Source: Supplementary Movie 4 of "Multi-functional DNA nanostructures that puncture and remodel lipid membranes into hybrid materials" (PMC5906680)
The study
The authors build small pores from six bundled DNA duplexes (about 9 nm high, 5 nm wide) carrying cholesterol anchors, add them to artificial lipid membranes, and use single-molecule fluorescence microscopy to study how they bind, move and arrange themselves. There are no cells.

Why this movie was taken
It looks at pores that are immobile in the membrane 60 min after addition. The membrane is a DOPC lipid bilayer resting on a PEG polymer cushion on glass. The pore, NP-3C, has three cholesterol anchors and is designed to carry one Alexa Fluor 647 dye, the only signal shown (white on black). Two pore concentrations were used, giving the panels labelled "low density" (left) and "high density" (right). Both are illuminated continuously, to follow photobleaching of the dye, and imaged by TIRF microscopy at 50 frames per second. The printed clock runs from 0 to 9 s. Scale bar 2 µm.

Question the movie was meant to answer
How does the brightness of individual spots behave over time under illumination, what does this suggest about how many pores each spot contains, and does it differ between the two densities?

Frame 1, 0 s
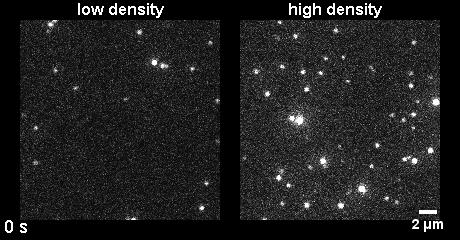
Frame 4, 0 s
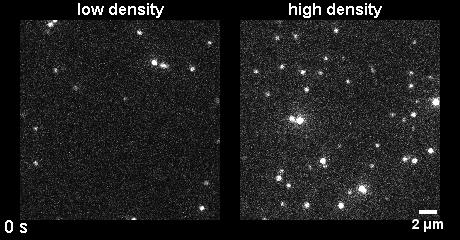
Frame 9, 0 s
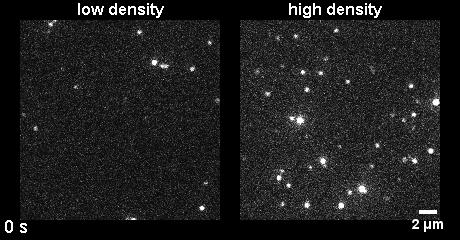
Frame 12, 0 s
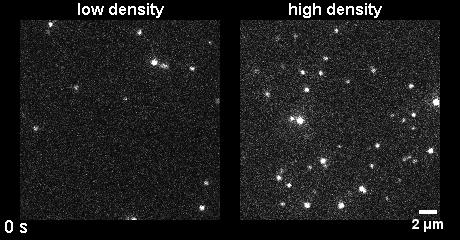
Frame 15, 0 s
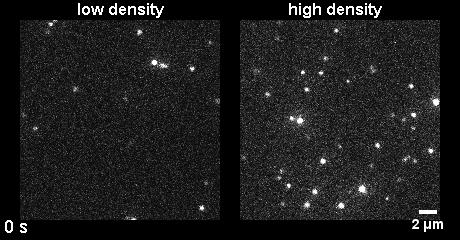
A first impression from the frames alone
Sparse pores sit in resolved groups about 0.4 to 1.3 µm apart, more often than random placement predicts. Seen: with about twenty spots on about 22 × 22 µm, a triple at the upper left, a triple around the brightest spot and a pair at the bottom edge give about six or seven pairs closer than roughly 1 to 1.3 µm. Calculation: random placement gives about 1.2 pairs within 1 µm and about 2 within 1.3 µm. Inference: these members are separately resolved, so direct cholesterol-driven contact between 5 nm pores cannot explain the spacing. Pinning patches of micrometre size could, such as cushion gaps, bilayer defects or adhered lipid debris. A break-up of aggregates during landing is another option. The notes treated only groups hidden within one diffraction spot. Counts are by eye and small.

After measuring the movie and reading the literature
A few close spot groups, probably chance
In one sparse view of DNA pores stuck in an artificial membrane, five pairs of spots sit closer than about a micrometre where about 1.7 are expected, but only 1 of 3 movie views of stuck pores clearly shows this, so it is best read as chance, perhaps with a few clumps or bits of lipid.

The claim is that sparse DNA pores on the cushioned membrane sit in resolved groups 0.4 to 1.3 um apart more often than chance allows, pointing to micrometre-sized pinning patches. The test that would establish it, many low-density fields with a lipid or cushion label, cannot be run here. The smaller tests that can be run mostly come out against it.

The groups are there. I find 24 spots in the low-density panel, with a chain of three at the upper left, a row of three around the brightest spot and a pair at the bottom edge. Separated members bleach at their own times and their fluctuations are unrelated, so they are different objects, not reflections of one bright spot.

The excess is thin. There are five pairs at 0.5-1.1 um against about 1.7 expected, p 0.013-0.035, before allowing for the fact that the eye chose groups and distance. Widening the window to 1.3 um gives p 0.11, and by 2 um the count equals expectation. Without the border, or without any one group, it is no longer significant.

It does not clearly repeat. Only 1 of 3 immobile movie fields clearly shows it, and the pooled count is 70 pairs against 61, p 0.13. The high-density panel has five pairs where grouping a third of the spots would give about 15, so the test could have seen it. Movie 2 at 60 min leans towards an excess, with p from 0.02 in one rendered null to mostly 0.05-0.2 in others. This is the main evidence against my reading. In the paper's figures, digitised by eye, none of five sets of localised immobile spots shows an excess (Fig. 4a low density and four sets in Fig. 4e), though the authors' detection may drop close neighbours. Ten bright uncircled objects in Fig. 4a bring an excess of 6 pairs against 2.4. That suggests a few clumps or lipid remnants, which is inference.

If patches captured pores, new clusters after bleaching should land within a micrometre of old ones. In Fig. 4e, same-site pairs are enriched but pairs at 0.3-1.1 um are not (3 against 3.1).

The paper examines pores within one diffraction spot and persistence of positions. I found no spacing analysis of resolved spots there, nor in the searches.

Best reading: chance in a single small field, perhaps with a few debris or aggregate sites. The cause is untested, and widespread pinning patches are not supported.

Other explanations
1. Debris, protrusions or multi-pore aggregates at a few places (about 15% as main cause). For: the brightest group has a halo and multi-step decay; close pairs in Fig. 4a come from uncircled bright objects; the paper reports strong NP-3C binding to protrusions and immobile pores at nanotube edges and branches. Against: few objects, no lipid channel.
2. General micrometre-scale pinning patches (about 5%). For: the lean in Movie 2 at 60 min, which a 17-33% grouped model also fits. Against: high-density panel rejects 17% (P=0.007) and 33% (P<0.01). Patches predict new clusters near old ones after bleaching: in Fig. 4e, digitised by eye, before/after pairs are enriched under 0.3 um (5 vs 0.24) but not at 0.3-1.1 um (3 vs 3.1, p=0.58). At 0.5-1.5 um they are 9 vs 5.5, p=0.09, but the unrelated control pair shows the same lean (15 vs 10, p=0.08). PICCS in Fig. 4f gives about 22 nm correlation but stops at about 0.32 um.
3. Aggregates breaking up on landing (about 5%): cannot be tested here.
4. Optical ghost (under 1%): excluded for the separated pairs by independent bleaching.

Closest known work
PMC5906680 (source, opened), the nearest: same pores and membrane; clusters inside one diffraction spot, 9.2% of positions persisting after bleaching. What it lacks is spacing of resolved spots; what is left as new after my tests is nothing established.
PMC8779190 (opened, passages): cholesterol-driven aggregation of DNA channels by PAGE, confocal and current recordings; no spacing of resolved spots on a supported membrane seen.
PMC8707602 (opened, but passages returned were mostly references; abstract read): cholesterol-induced aggregation of DNA origami and assembly yield.
PMC11957375 (abstract only, not opened): heterogeneous lipid dynamics in colloid-supported bilayers; different probe, no pores.

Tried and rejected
Optical ghosts. Detection threshold as the cause (4-7 pairs across settings). Thinning to 24 spots: 5 or more pairs in 4.9% of draws from Movie 2 at 60 min and 0.5% from the high-density panel, so the low panel is somewhat unusual. Movie 2 at 60 min over 12 detection settings with random and 1.5-um-jitter nulls: p 0.04-0.84, mostly 0.05-0.2. Faint diagonal streaks in the time average were not tied to the groups. A check returned no output and was rerun as checks. Not possible here: pair correlation over all the authors' low-density clusters, a lipid or cushion channel, a second pore colour.

